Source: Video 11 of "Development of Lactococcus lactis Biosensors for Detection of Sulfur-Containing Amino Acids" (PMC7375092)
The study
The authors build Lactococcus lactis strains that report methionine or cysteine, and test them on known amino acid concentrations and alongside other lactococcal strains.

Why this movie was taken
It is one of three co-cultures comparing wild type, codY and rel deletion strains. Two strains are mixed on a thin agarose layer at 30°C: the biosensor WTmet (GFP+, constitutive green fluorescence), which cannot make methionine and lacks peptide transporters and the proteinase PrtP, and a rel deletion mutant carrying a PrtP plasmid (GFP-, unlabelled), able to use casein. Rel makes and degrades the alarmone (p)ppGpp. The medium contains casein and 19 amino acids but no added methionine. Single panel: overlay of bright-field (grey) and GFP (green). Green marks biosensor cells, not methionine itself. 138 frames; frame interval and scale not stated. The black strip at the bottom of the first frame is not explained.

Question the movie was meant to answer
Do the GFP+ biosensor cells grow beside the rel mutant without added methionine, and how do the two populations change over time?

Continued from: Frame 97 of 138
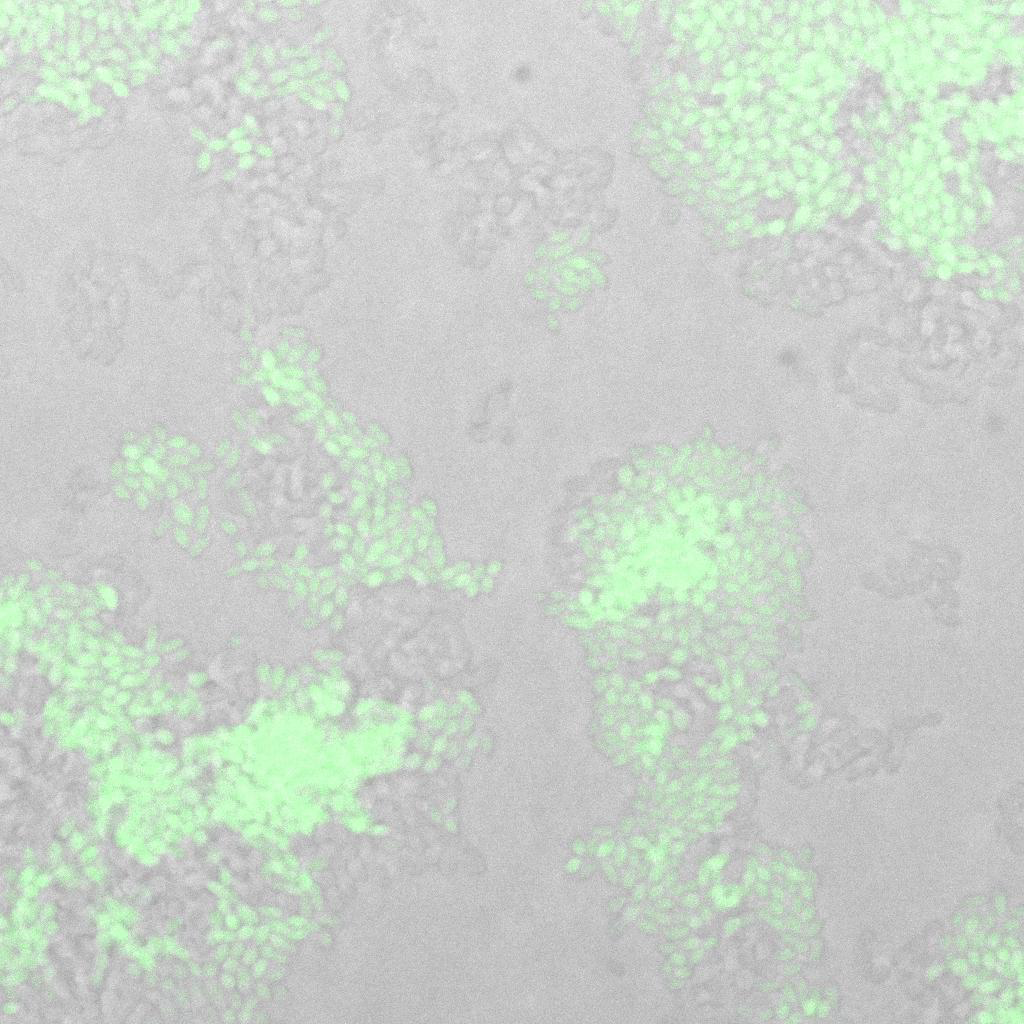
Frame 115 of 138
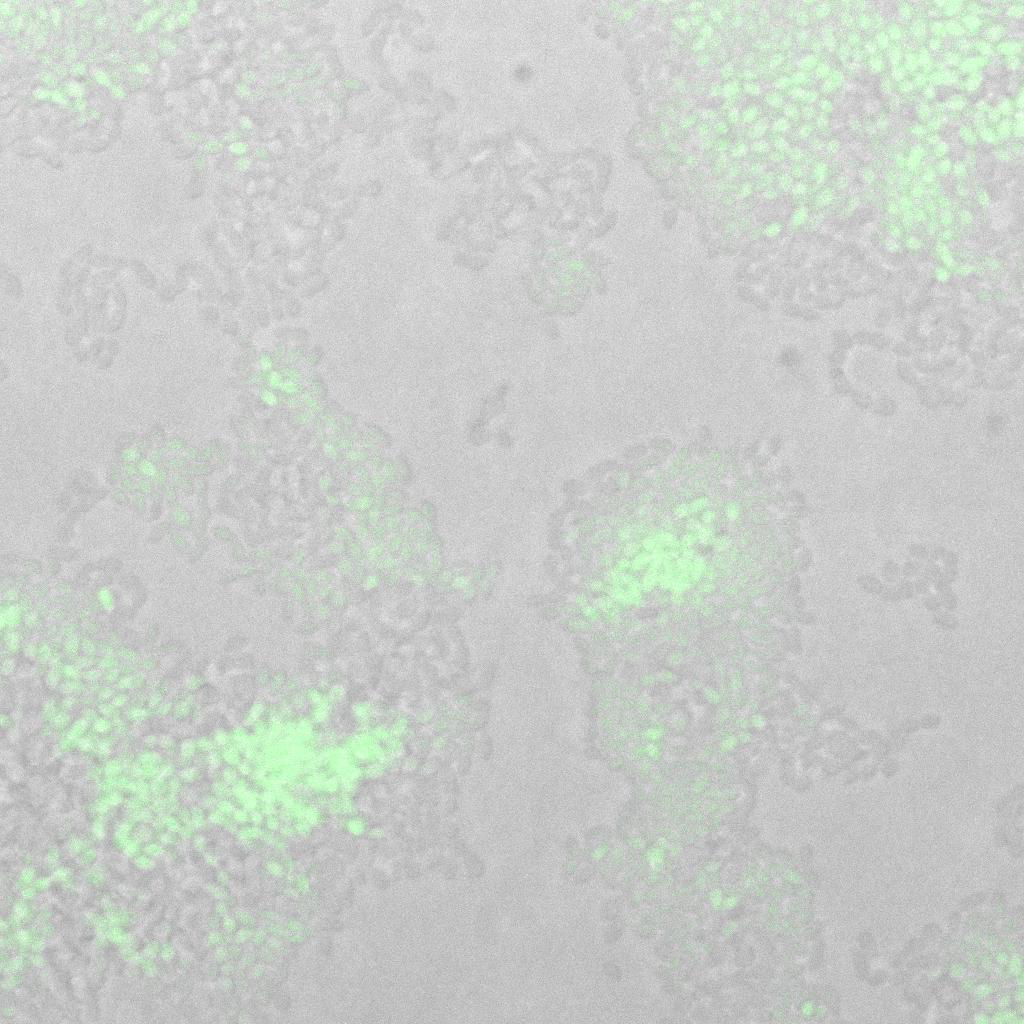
The biosensor keeps losing GFP signal while its cells stay in place, and neither strain shows convincing growth. The small single-layer colonies are now nearly dark but keep their outlines, so GFP area no longer measures biosensor biomass and faded cells could pass for rel mutants. Rel chains look sharper, yet their length and coiling hardly change, which points to a focus shift rather than renewed growth.

The signal seems to retreat from colony margins toward crowded centres, whose saturation eases enough to resolve individual cells. That pattern need not mean that edge cells lose GFP faster. Cells of different starting brightness lose a similar absolute amount, so the dimmest simply reach the display floor first, while stacked centres began above the display limit. The retreat therefore cannot decide between bleaching and acid quenching, and part of the fall could come from the detection threshold. Bleaching without replacement in starved cells remains plausible. A few cells stay bright among faded neighbours, probably because they held more GFP. Persistent outlines argue against widespread lysis but do not prove viability.

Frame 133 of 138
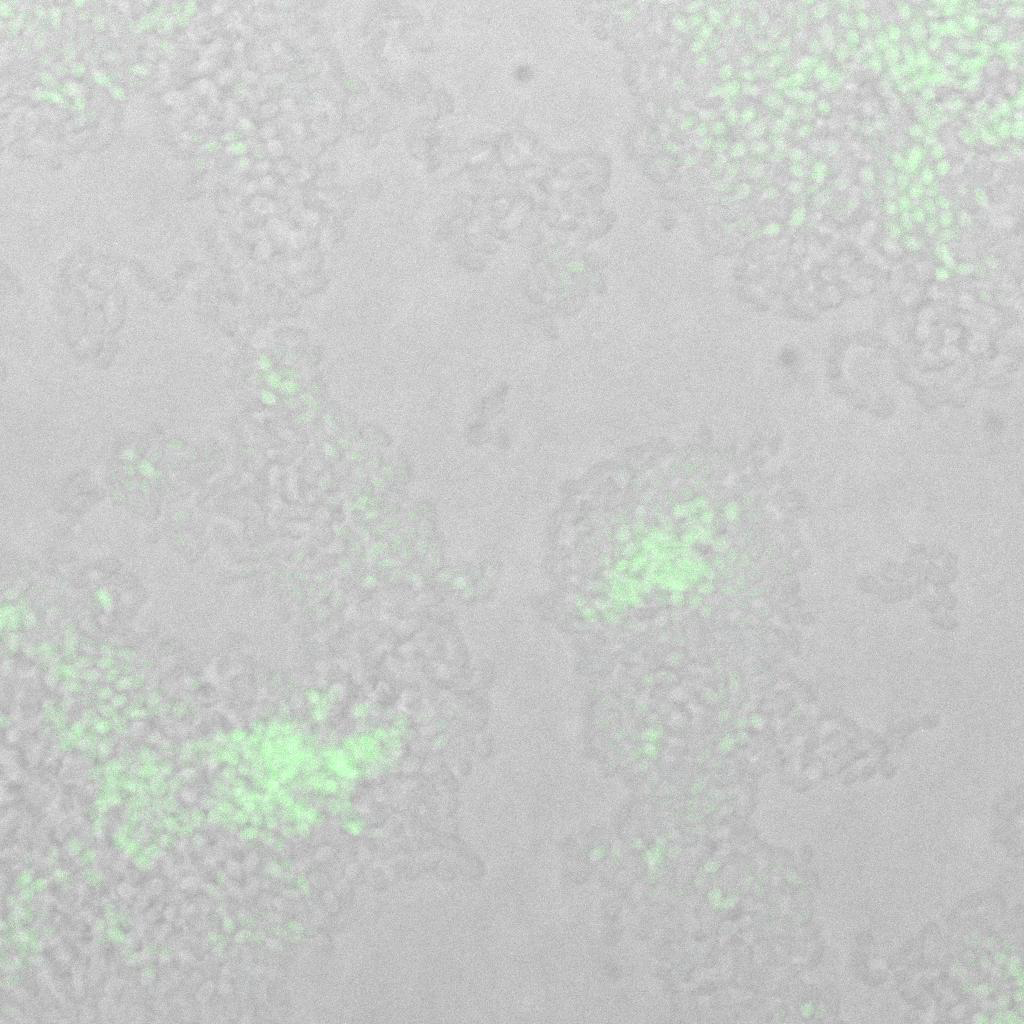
Both strains remain arrested, and only the biosensor's GFP signal is still declining. Biosensor and rel cells keep their places, and no chain clearly lengthens, so nothing here suggests a second release of methionine that the biosensor could use. The small single-layer GFP+ colonies are almost dark, while the piled-up centres dim more slowly.

In the large spread colony, bright cells now stand out among dim neighbours, although they share nearly the same surroundings. Cells that were already brighter are the ones still visible, so the mosaic mainly reveals unequal GFP stores; differences in internal pH could add to it. The same few cells stay bright, including one beside a rel coil. A focus shift sharpens this mosaic and pales the rel chains, so it should not be read as renewed expression or lysis.

Overall, the biosensor grew first and fastest without added methionine, then stopped while rel cells continued slowly. In the companion co-cultures it also forms colonies beside the codY mutant, but hardly grows beside wild-type PrtP+ cells. Its growth therefore depends on its partner, although that could mean either that the mutants leak more methionine or that they consume less of a trace.

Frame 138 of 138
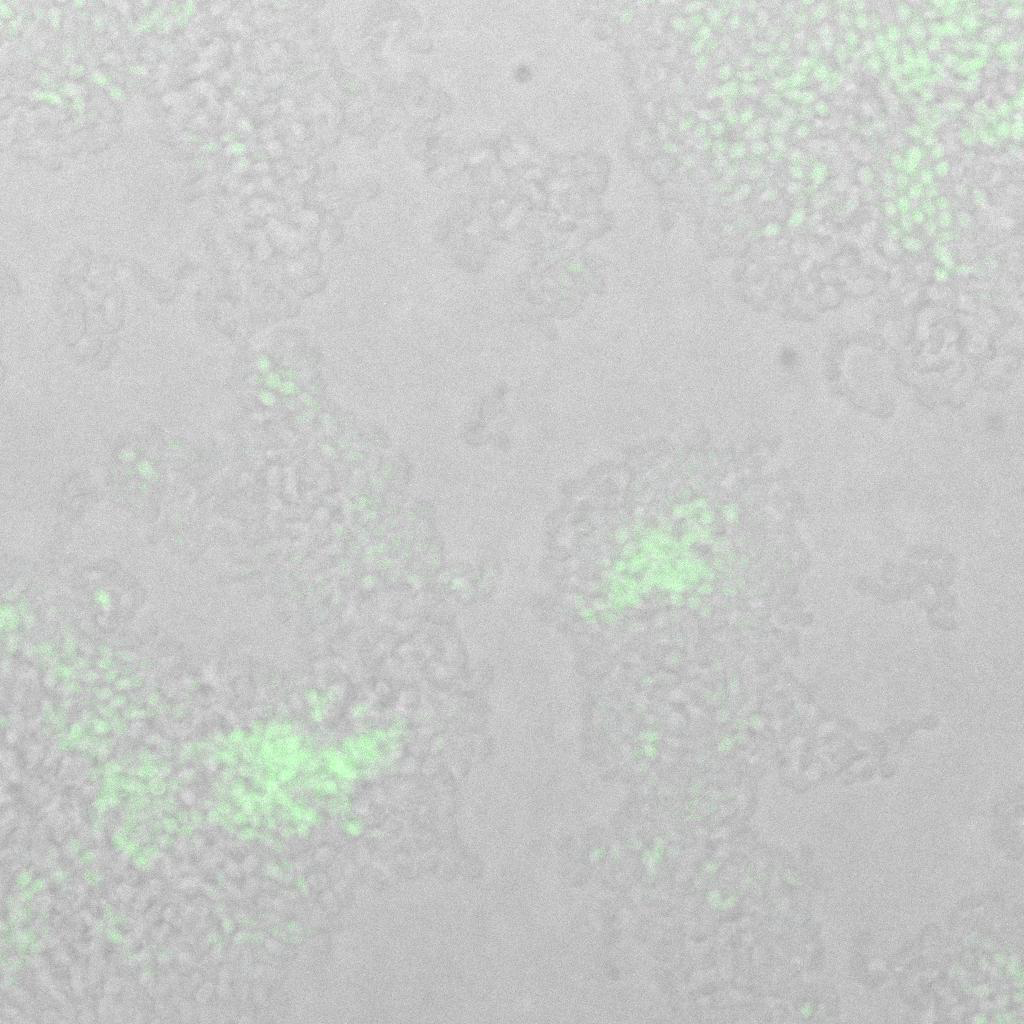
The co-culture ends in arrest, with neither strain dividing or rearranging over these last frames. Biosensor cells hold their positions in both the piled-up centres and the spread colony, and the same individuals remain bright among dim neighbours. Such stable differences suit cells that no longer divide or make much new protein, so each probably keeps whatever GFP it had left. Any further fading is slight, barely beyond frame-to-frame variation, and too small to separate bleaching from a fall in internal pH.

The rel coils keep their shape. The short lone rel chain loses contrast along with its surroundings, which points to focus drift rather than lysis.

The movie therefore shows that the biosensor can grow beside the rel mutant without added methionine, but only for a limited period. Arrest does not mean death: adding methionine now would test whether these cells are starved but still viable, or held back by acid or another limit.

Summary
The PrtP-bearing rel mutant should cut casein outside its cells, import peptides and perhaps leak methionine. The biosensor, unable to make methionine or use those peptides, should grow only if free methionine reaches it. Times are frame numbers, because the interval is unstated.

At frame 1 both strains are sparse and mixed. By frame 19 the biosensor leaves lag first and its GFP rises. By frames 37-48 it grows exponentially, at similar rates in isolated and crowded colonies, into fused, partly piled-up colonies, while rel cells slowly form chains. Biosensor growth slows across the whole field at about frames 50-55 and nearly stops by frame 61, although open agarose remains. Rel chains thicken and coil until about frames 70-79, then arrest. GFP is already falling in single-layer colonies by frame 79 and keeps falling afterwards, but biosensor cells mostly keep their outlines, so fading does not mean that they disappeared. At frame 138 neither strain grows. Methionine exhaustion probably stopped the biosensor, but acidification or another nutrient limit could contribute.

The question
Largely answered. The biosensor clearly grows beside the rel mutant without added methionine: frames 1, 19, 37 and 48 show isolated pairs and small groups becoming colonies. The population balance also changes, from mostly unlabelled cells at frame 1 to biosensor dominance by frame 48. Frames 61-79 then show the biosensor halted while rel cells still add some biomass, and frames 97-138 show both near arrest.

The companion movies sharpen the comparison. Beside wild-type PrtP+ cells, which grow fast, biosensor cells enlarge only about 1.2-fold over 20 frames and stay as singles and pairs; beside the codY mutant they form colonies, then stop. Carry-over or medium traces alone are therefore an unlikely explanation, and partner genotype appears to matter. It is still not proof that rel cells supply the methionine: the fast-growing wild type may take up traces first, starting cultures may differ, and there is no biosensor-only control.

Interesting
First, rel cells stay in chains that coil into knots, whereas biosensor cells form short chains (frames 24-32) and then pack into colonies. Wild-type cells with PrtP also begin as short chains but soon make flat, packed sheets. I am fairly sure of the difference, but not its cause. PrtP has been reported to degrade the autolysin AcmA, which helps lactococcal daughters separate (PMC3738550 for AcmA's role), yet the wild-type sheets suggest that PrtP alone is not enough. Testing rel and wild type with and without PrtP, plus added AcmA, would distinguish them.

Second, biosensor cells lose GFP and some stay bright to the end (frames 79-138). Cells of different brightness lose similar absolute amounts, so the dimmest vanish first and the pattern mostly reveals unequal GFP stores. Bleaching, acid or the detection limit could drive the fall; stalled biosensor cells beside codY keep most of their signal, so arrest alone does not require it. A pH-insensitive second reporter, reduced illumination and a viability stain would help.

Third, biosensor growth stops almost together in isolated and crowded colonies while rel growth continues (frames 50-79). A shared, diffusible limit such as methionine fits best, with rel cells sustained by casein peptides, but they may also tolerate acid better. Adding methionine or buffer separately after arrest would test this.

